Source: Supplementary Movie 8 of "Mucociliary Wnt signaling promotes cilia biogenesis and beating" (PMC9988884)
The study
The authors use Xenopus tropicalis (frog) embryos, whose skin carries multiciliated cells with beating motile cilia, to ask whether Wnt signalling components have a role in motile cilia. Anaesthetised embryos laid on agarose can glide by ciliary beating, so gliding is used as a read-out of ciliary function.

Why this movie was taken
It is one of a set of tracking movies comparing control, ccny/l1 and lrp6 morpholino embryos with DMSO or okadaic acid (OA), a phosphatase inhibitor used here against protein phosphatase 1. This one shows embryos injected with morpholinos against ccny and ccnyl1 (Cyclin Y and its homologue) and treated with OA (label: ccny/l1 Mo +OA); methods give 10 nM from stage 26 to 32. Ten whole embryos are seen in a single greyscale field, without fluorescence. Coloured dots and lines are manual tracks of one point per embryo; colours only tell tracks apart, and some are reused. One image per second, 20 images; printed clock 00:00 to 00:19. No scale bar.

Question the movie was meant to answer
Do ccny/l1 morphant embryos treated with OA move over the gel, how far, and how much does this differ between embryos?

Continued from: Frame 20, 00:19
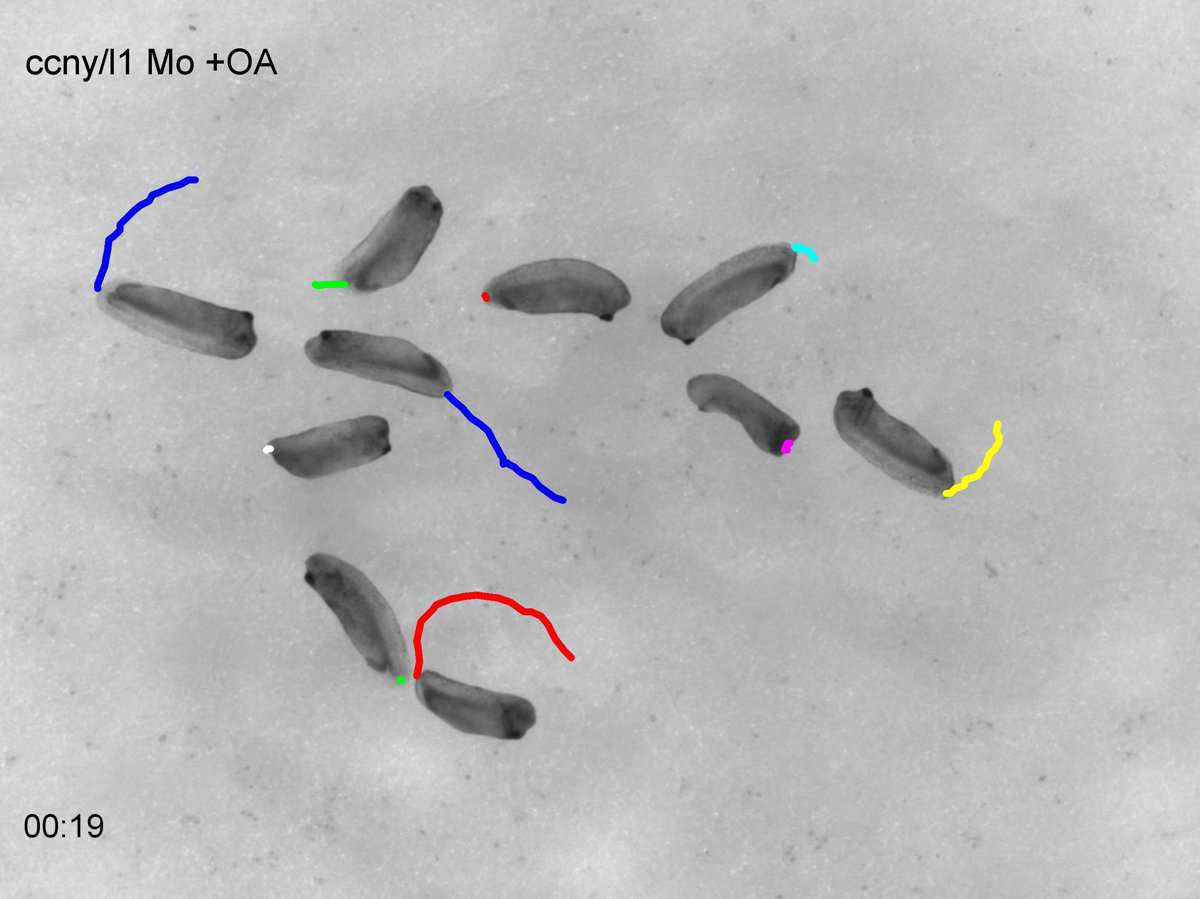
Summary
In normal frog embryos, epidermal multiciliated cells beat in a coordinated way, pushing fluid tailward and the anaesthetised body headward. Here cyclin Y and its homologue are targeted by morpholinos, and OA inhibits phosphatases. Propulsion, probably ciliary, remains but is very uneven.

The central embryo glides head first until about 00:04, creeps beside a neighbour's head until about 00:11, then recovers and ends about one body length from its start. The lower embryo advances, turns, touches its neighbour's tail at about 00:06, keeps rotating after contact and has turned a full 180° by 00:19. Two embryos mainly turn, by about 70° and 55°: the first pivots near its head, the second about its middle. Two creep by less than a fifth of a body length, and four stay essentially still. Bodies do not flex rhythmically, headings differ and the background does not drift, which argues against swimming or a shared current.

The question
Yes, some treated morphants move, but very unequally. In body lengths, centres end about 0.9, 0.65, 0.3, 0.2, 0.2 and 0.1 from their starts, and four near zero. Speed also varies within an embryo. Tail tracks exaggerate travel in turning animals, and distances are relative because there is no scale bar.

In the companion movies, the median shift over the same 19 seconds is about 1 body length in control-morpholino embryos, 0.03 in ccny/l1 morphants with DMSO (largest 0.2), and 0.1 here. OA therefore goes with more movement in some morphants, well short of control as a group. With ten embryos in one movie per condition, this supports a partial, uneven rescue. Cilia are not visible, and OA inhibits PP2A more potently than PP1 (PMC5128750), so neither restored beating nor PP1 involvement is shown.

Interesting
Both turning embryos swing the head toward the cement-gland (ventral) side, in opposite senses because they lie on opposite flanks. Nine of ten control embryos also turn ventrally, some only slightly, so belly-ward turning may be a normal bias of gliding, perhaps from ciliary flow angled across the flank. The lower embryo does the opposite, turning 180° dorsally, as does one creeper by less than 20°. The directions are clear; that reversed turning reflects disturbed ciliary orientation or patchy knockdown is a guess. Flipping embryos onto the other flank and imaging beads along the skin would test it.

The central embryo slows as its head comes within a few percent of a body length of its neighbour's head and speeds up as the gap widens. Mucus or disturbed flow may hinder it. The timing fits, but it also slows in the last second with no neighbour near; repeat with isolated embryos.

Several still embryos have ordinary body shapes, so gross deformity does not explain all the immobility. Adhesion or patchy knockdown could. I am confident of the dissociation, not its cause. Ciliary imaging, a lineage tracer and gentle detachment of the same animals would separate these.

